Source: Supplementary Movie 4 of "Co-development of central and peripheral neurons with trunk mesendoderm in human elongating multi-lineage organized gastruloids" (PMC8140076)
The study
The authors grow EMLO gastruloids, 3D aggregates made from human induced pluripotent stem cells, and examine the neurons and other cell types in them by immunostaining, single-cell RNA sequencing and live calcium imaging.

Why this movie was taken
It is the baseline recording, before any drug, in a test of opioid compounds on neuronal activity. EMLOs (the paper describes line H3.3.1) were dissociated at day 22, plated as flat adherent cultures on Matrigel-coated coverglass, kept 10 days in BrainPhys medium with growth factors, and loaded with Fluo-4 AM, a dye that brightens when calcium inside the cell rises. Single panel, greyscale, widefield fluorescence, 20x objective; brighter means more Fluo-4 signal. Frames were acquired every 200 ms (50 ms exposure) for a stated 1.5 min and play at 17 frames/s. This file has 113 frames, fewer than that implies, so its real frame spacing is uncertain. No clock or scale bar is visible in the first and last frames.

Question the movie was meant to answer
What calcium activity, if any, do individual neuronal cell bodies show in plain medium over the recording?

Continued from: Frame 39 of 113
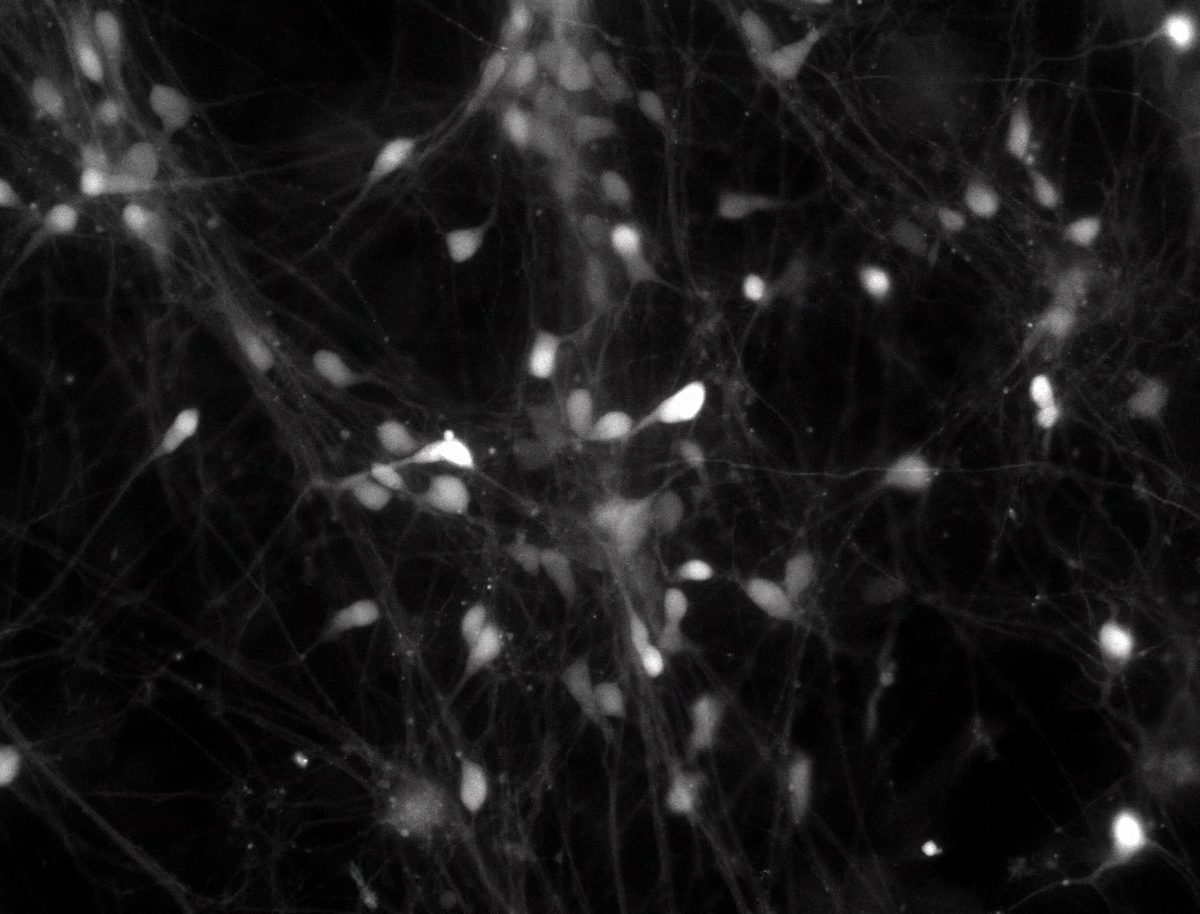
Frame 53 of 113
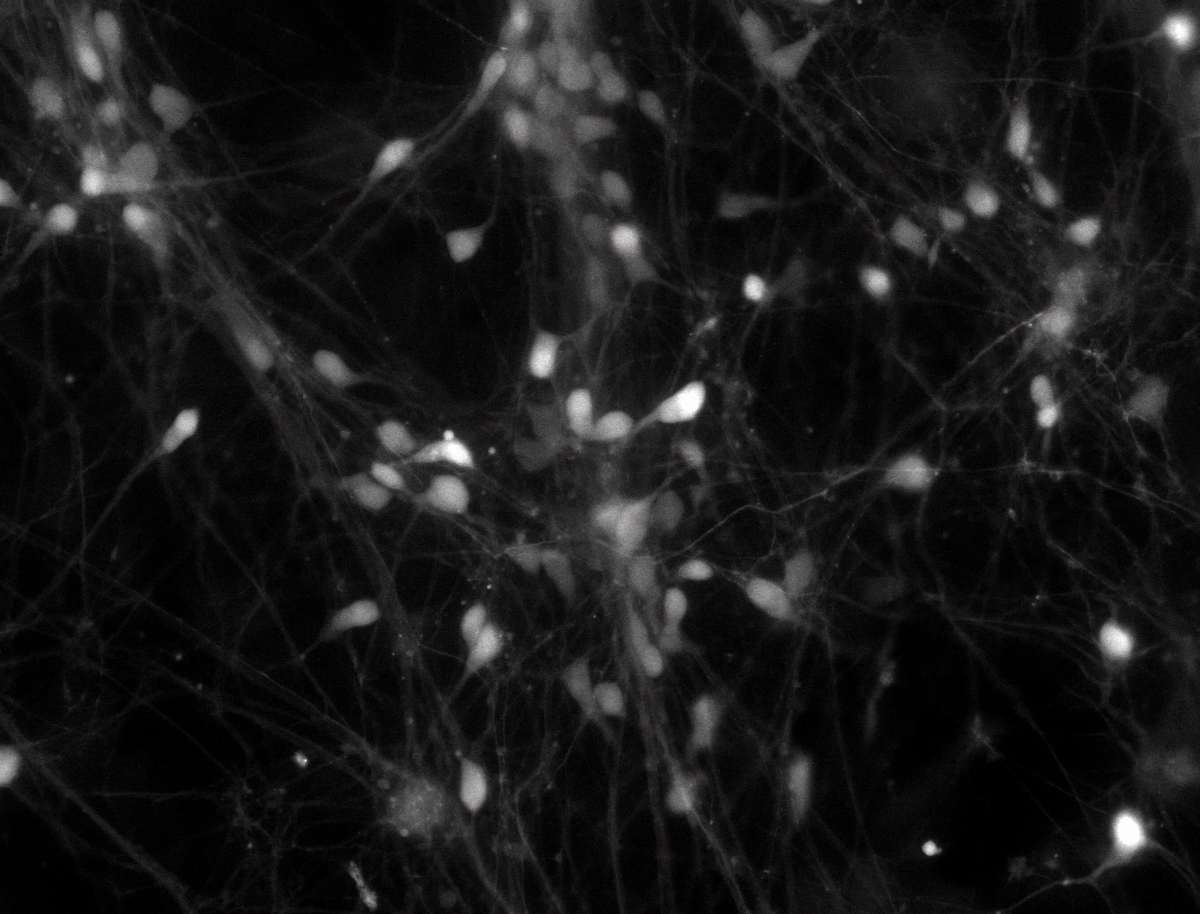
Calcium clearance now dominates in the strong responders, while spikes in other cells light up long axon-like processes. The teardrop's basal process is nearly back to its starting level by frame 53, while the core of its soma is still close to saturation, having risen within two or three frames. Entry through channels is quick; pumps, exchangers, ER uptake and dye buffering set the slower decay, and a thin process, with more membrane for its volume, should clear sooner than a soma. The crescent-shaped neuron, the upper soma of the stacked pair and the elongated neuron below the centre also fall, so their second transients were reversible too.

The neuron at the base of the upper-left cluster fires a third time at frame 46. The oval neuron left of the right-hand cluster, which had faded, rises from frame 44 to 50 and is clearing by frame 53, as the round soma left of the teardrop's process brightens. Thin branches below the right-hand cluster sharpen by frames 48 to 51, and at frame 52 a long process running from that cluster toward the centre stands out along its length. That is far too fast for calcium diffusion and fits propagated action potentials. The large neuron it passes barely changes, so proximity alone does not show synaptic drive, and the process's parent soma cannot be traced.

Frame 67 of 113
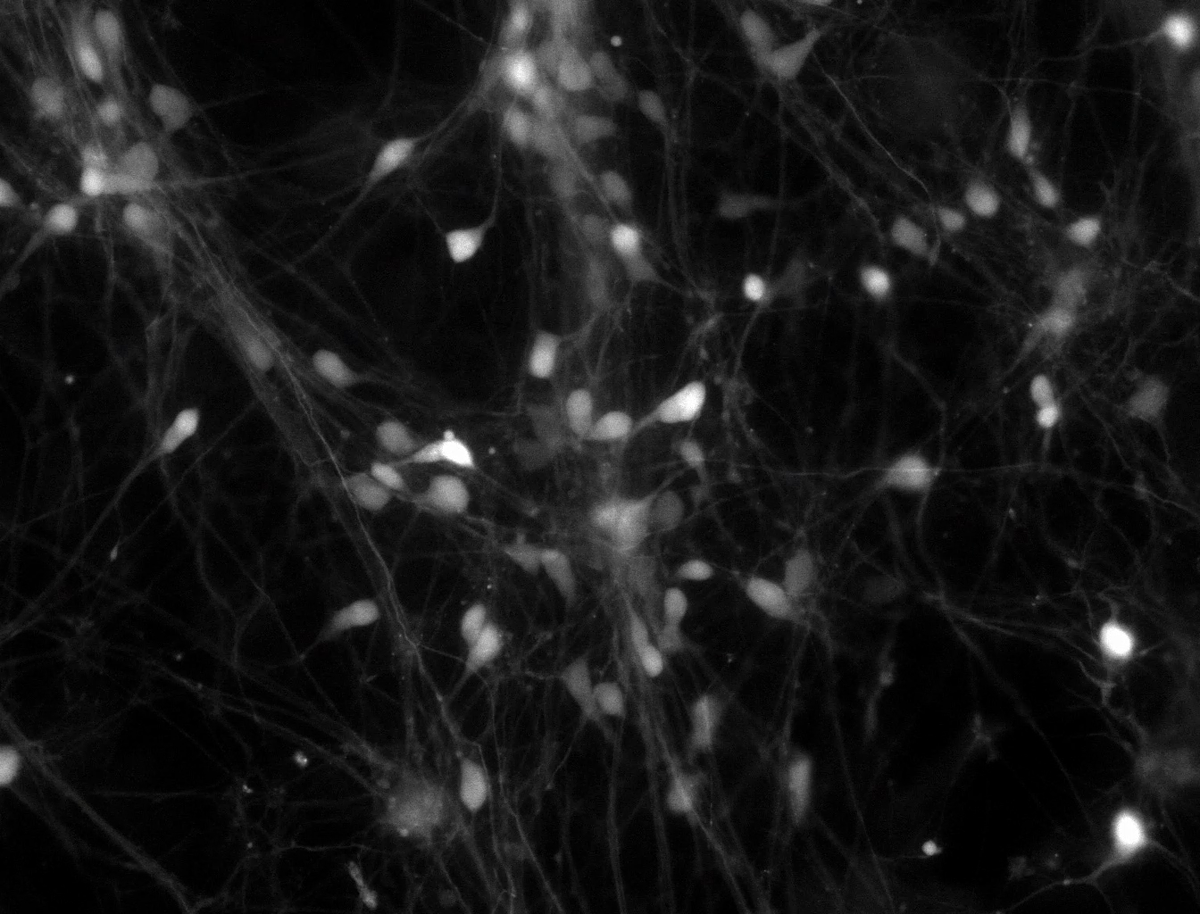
Single neurons go on bursting repeatedly on their own schedules. The crescent-shaped neuron dims to about frame 55, creeps up, then saturates by frames 60 to 61 together with its left process, and is easing by frame 67. This further fast rise fits another spike burst opening voltage-gated channels, and the touching somata stay nearly flat. The elongated neuron below the centre fires again slightly earlier, jumping at frame 54, peaking near frame 58 and then clearing. The upper soma of the stacked pair fires a third time at frames 55 to 56, smaller than before, and also clears.

The isolated teardrop neuron left of the column, an early responder, climbs again from frame 62 through frame 67. One soma in the upper column climbs more slowly, from frame 53 to about frame 62, and stays high.

By frame 65 a long process sharpens along the left bundle, probably a firing axon of untraced origin, while the process from the right-hand cluster has faded.

One compact lower-right soma, whose slow dimming had brought it out of saturation, jumps at frame 62 and its neurites become visible by frame 67, so it is probably a living, excitable neuron rather than a calcium-overloaded cell.

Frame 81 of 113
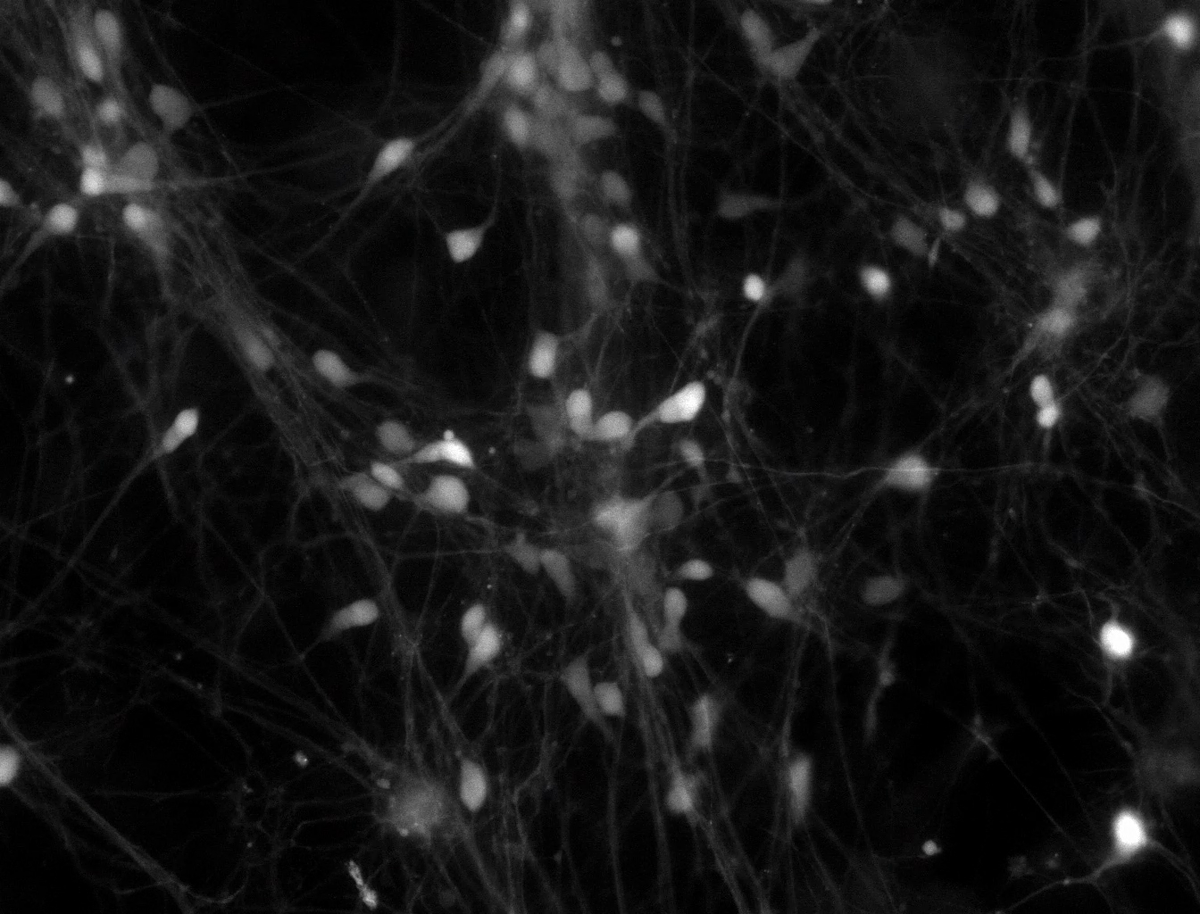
Calcium clearance returns the recent bursters toward rest while other neurons, including one that had been almost invisible, begin transients. The crescent-shaped neuron and the isolated teardrop cell left of the column fade gradually from frame 67 to 81, and the upper-column soma that had stayed high dims from about frame 72. Meanwhile a nearly dark neuron below the large cell right of centre rises almost threefold over frames 72 to 75 and then eases slowly, so a faint soma need not be an inactive one. In the same frames the upper soma of the stacked pair fires a fourth time, again without its partner. A second upper-column soma rises around frame 76, and the neuron at the base of the upper-left cluster fires again by frames 78 to 80.

A thin process crossing the open space above the crescent neuron and continuing past its group appears along its length by frames 71 to 72, then fades by about frame 79. That fits a brief spike burst travelling down an axon. The crescent soma keeps dimming as this fibre passes, so there is no sign that it excites that cell. The process along the left bundle fades too, supporting a transient axonal signal.

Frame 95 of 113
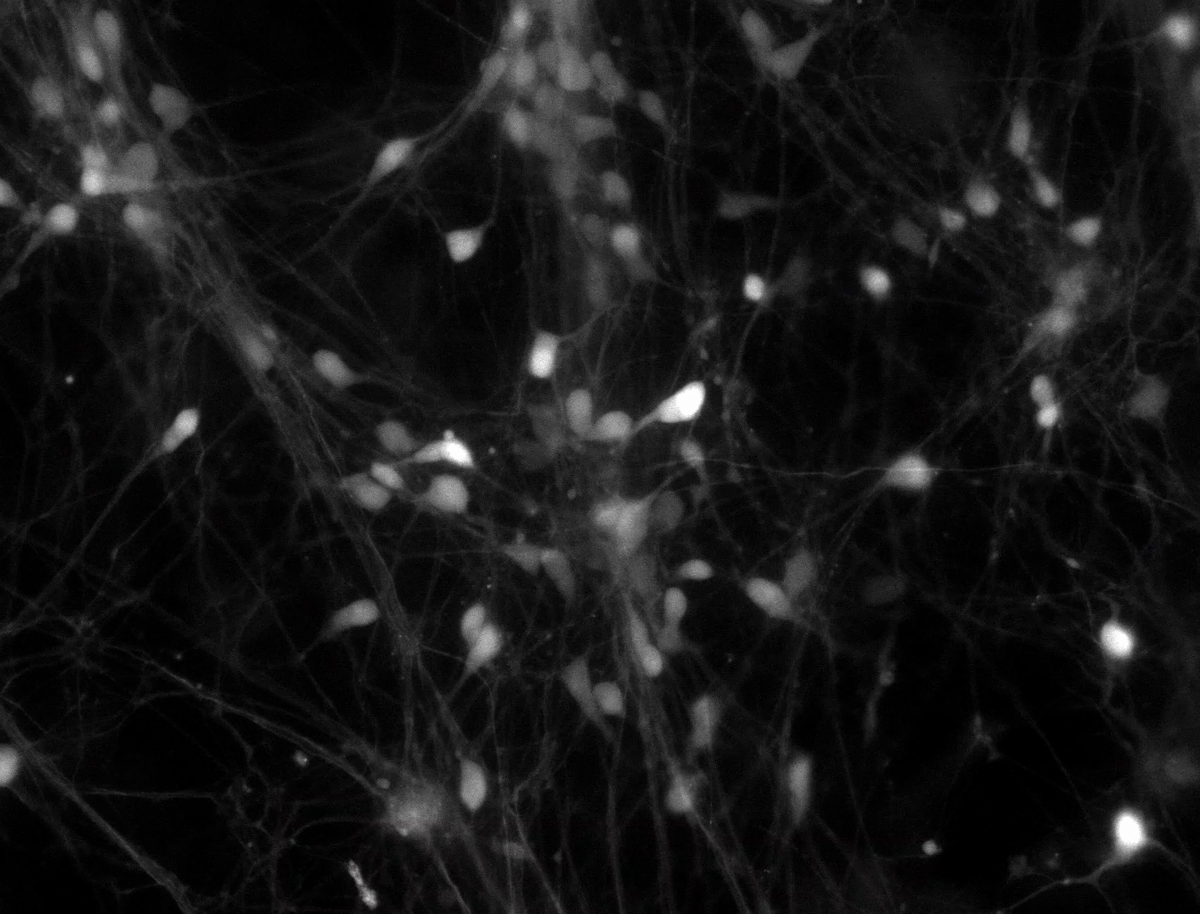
The teardrop and crescent neurons both fire again, this time together: each jumps at frame 84, with the teardrop soma saturating and its basal process brightening. The compact soma at the foot of the upper column follows from frame 88. Shared synaptic input could align the first two, as it might have at frames 9 to 10, but the crescent's bursts at frames 39 and 60 brought no teardrop rise and the teardrop's at frame 32 no crescent rise, so any coupling is not obligatory and chance remains possible. The round somata against the teardrop's process stay flat. The teardrop clears from the moment it peaks: by frame 95 its basal process has lost more than half its rise, keeping the quick-entry, slow-clearance pattern of its earlier burst.

A winding process at lower left lights along its length by frame 83 and fades by about frame 93, probably a spiking axon whose soma cannot be traced. A beaded process nearby sharpens by frame 95.

Calcium clears from the nearly dark neuron below the large cell, the second upper-column soma and the neuron at the base of the upper-left cluster, so their rises were reversible too. The isolated teardrop cell left of the column starts another transient at frame 93.

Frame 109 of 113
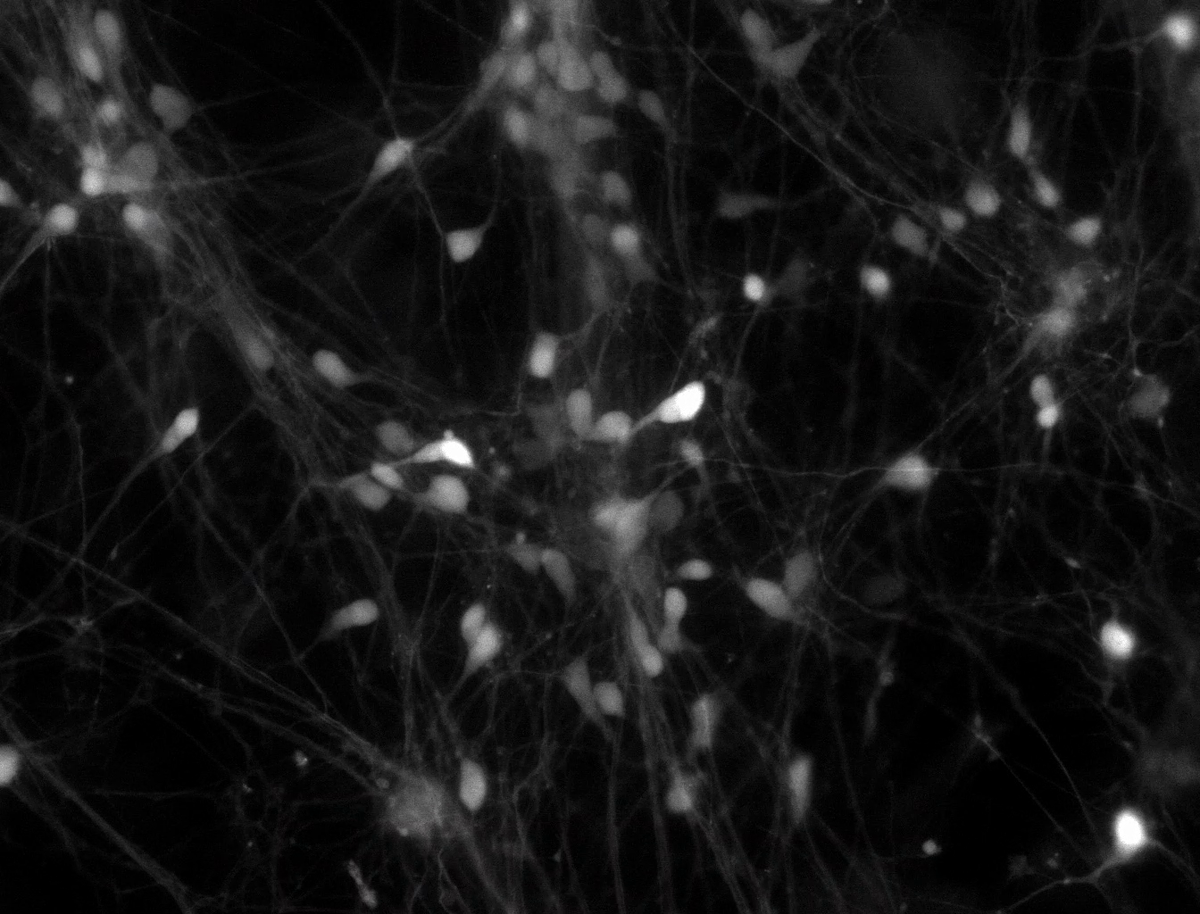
The teardrop and crescent neurons now part company, which weakens the case that shared input paced their last bursts. The teardrop eases to frame 100, then fires again at frames 101 to 102, its basal process and saturated area stepping up together, and clears from there. The crescent dims through this and jumps back only at frame 106 with its left process, when the teardrop shows no step; the somata touching the crescent stay nearly flat. The compact soma at the foot of the upper column simply clears.

The brightest lower-right neuron, clipped in its soma, gains saturated area and brighter neurites at frames 96 to 98, then recedes, so it too is excitable. The corner neuron at upper right, cleared after its long early plateau, fires again at frames 99 to 100.

Around frame 100, a thin process below the crescent's group and others running from the right-hand cluster toward the centre light along their lengths, then fade over several frames, as expected for brief axonal spike bursts. By frame 109 other long fibres cross the lower-left field. The oval neuron left of the right-hand cluster and the neuron at the base of the upper-left cluster also rise again, so drug-free firing remains recurrent and asynchronous.

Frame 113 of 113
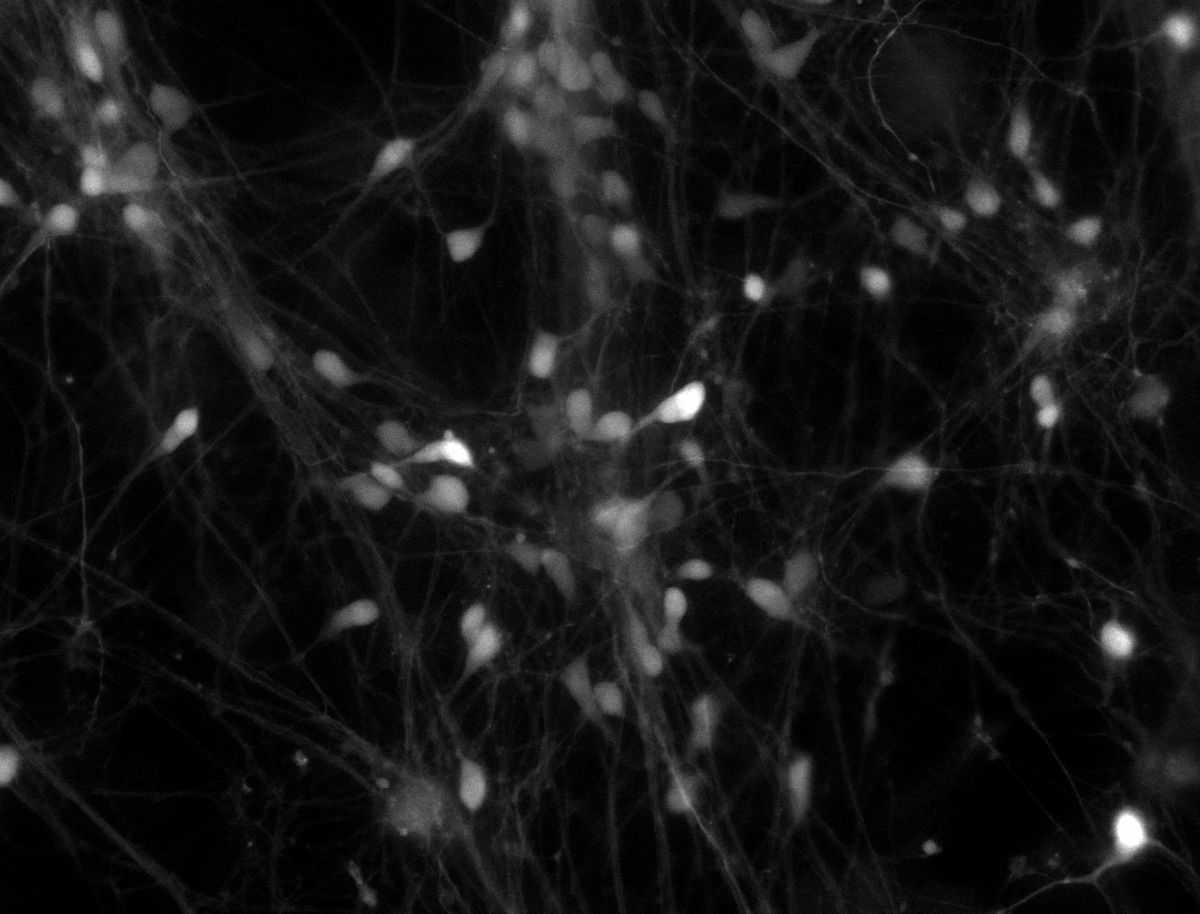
Long processes carry much of the new activity at the end of the recording, while most somata hold or slowly lose calcium. A process descending from the base of the upper-left cluster begins to show at frame 109 and is distinct along its length by frames 111 to 112. So is a looping, beaded fibre above the right-hand cluster, and a fibre in the bundle below centre sharpens over frames 112 to 113. Signal appearing along such lengths this quickly fits propagated spikes opening axonal calcium channels. The left process starts beneath a soma whose own signal stays flat; it may be that cell's axon, with too small a somatic rise to see, or only pass under it.

A few somata also renew. The small cell below centre, an early responder, finishes a fresh climb, one at the top of the upper-left cluster rises at frames 112 to 113, and the brightest lower-right neuron gains saturated area at frame 113. The teardrop and crescent neurons keep clearing from their last bursts.

The drug-free baseline is therefore recurrent, reversible and mostly asynchronous: over the whole recording a little more than half of the cell bodies show a transient and about a fifth show none. Whether synapses or intrinsic excitability drive it remains untested here.

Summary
Neurons rebuilt from dissociated EMLOs fire spontaneously, and Fluo-4 reports the resulting cytosolic calcium. Entry is quick, probably through voltage-gated channels opened by spike bursts; clearance by pumps, exchangers and ER uptake is slower, taking about 5 to 9 frames to halve in unsaturated somata. Frame spacing is uncertain: 113 frames is a quarter of the 450 that the stated settings imply, so frames may be about 0.8 s apart, but nothing in the file proves it.

Scattered somata rose by frames 3 to 5, then cleared while others started. The upper soma of the stacked pair fired four times, near frames 13, 37, 55 and 73. The central teardrop neuron rose at frames 9 to 13, 31 to 33, 84 and 101 to 102; the crescent at frames 10, 39, 60, 84 and 106. The neuron at the base of the upper-left cluster fired five times. Long axon-like processes lit along their lengths and faded, notably around frames 52, 72, 83 and 100, with more by frame 113. No wave engaged the whole field.

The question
In plain medium, neuronal somata show spontaneous, reversible calcium transients, often repeated, on mostly independent schedules. Of about 85 cell bodies, 49 rose by more than 10% within four frames at least once, 32 by more than 20%, and 15 never by 5%. Frames 13 to 14 and 37 to 39 (stacked pair), 31 to 53 (teardrop) and 72 to 81 (the nearly dark neuron) show it best. The quiet cells lost about 30% of their signal by the end, probably bleaching or slow settling, but rises against that slope are not lamp drift.

It answers only partly how much activity there is. Rates cannot be given in seconds, saturation hides peaks, Fluo-4 does not resolve single spikes, and video compression can shift an onset by a few frames. Synaptic and intrinsic drive cannot be separated, nor neuron subtypes named. Mostly individual firing suits a young network: dissociated cerebral-organoid neurons fired individually 16 days after plating and in synchronized bursts by 30 days (PMC6739638).

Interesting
Touching somata usually respond separately: the stacked pair's upper cell fired four times while its partner changed little. This suggests weak or absent gap-junction coupling there, although some developing neurons, such as starburst cells in the young mouse retina, are coupled (PMC10244514). One soma beside the crescent did rise with it at frame 39. Confidence is moderate; dye-transfer or paired recordings would test it.

The crescent's bursts are fairly evenly spaced, about 21 to 29 frames apart, and two of its five coincided with teardrop bursts (frames 9 to 10 and 84). Sliding one record along the other gives two such matches in roughly one position in six, so chance is enough. An intrinsic rhythm in the crescent is possible. Confidence is low; longer recordings, then glutamate and GABA receptor blockers or tetrodotoxin, would test both.

Resting brightness did not mark the active cells: 72% of the dimmest third fired, against 43% and 57% of the others, and a nearly dark neuron rose almost threefold. Clipping hides some rises in bright cells, so the trend itself is uncertain. Choosing cells by brightness could still bias the opioid comparison, especially as the paper's DAMGO movie shows a different field with more clipped cells. Ratiometric imaging of the same cells before and after drug would avoid this.

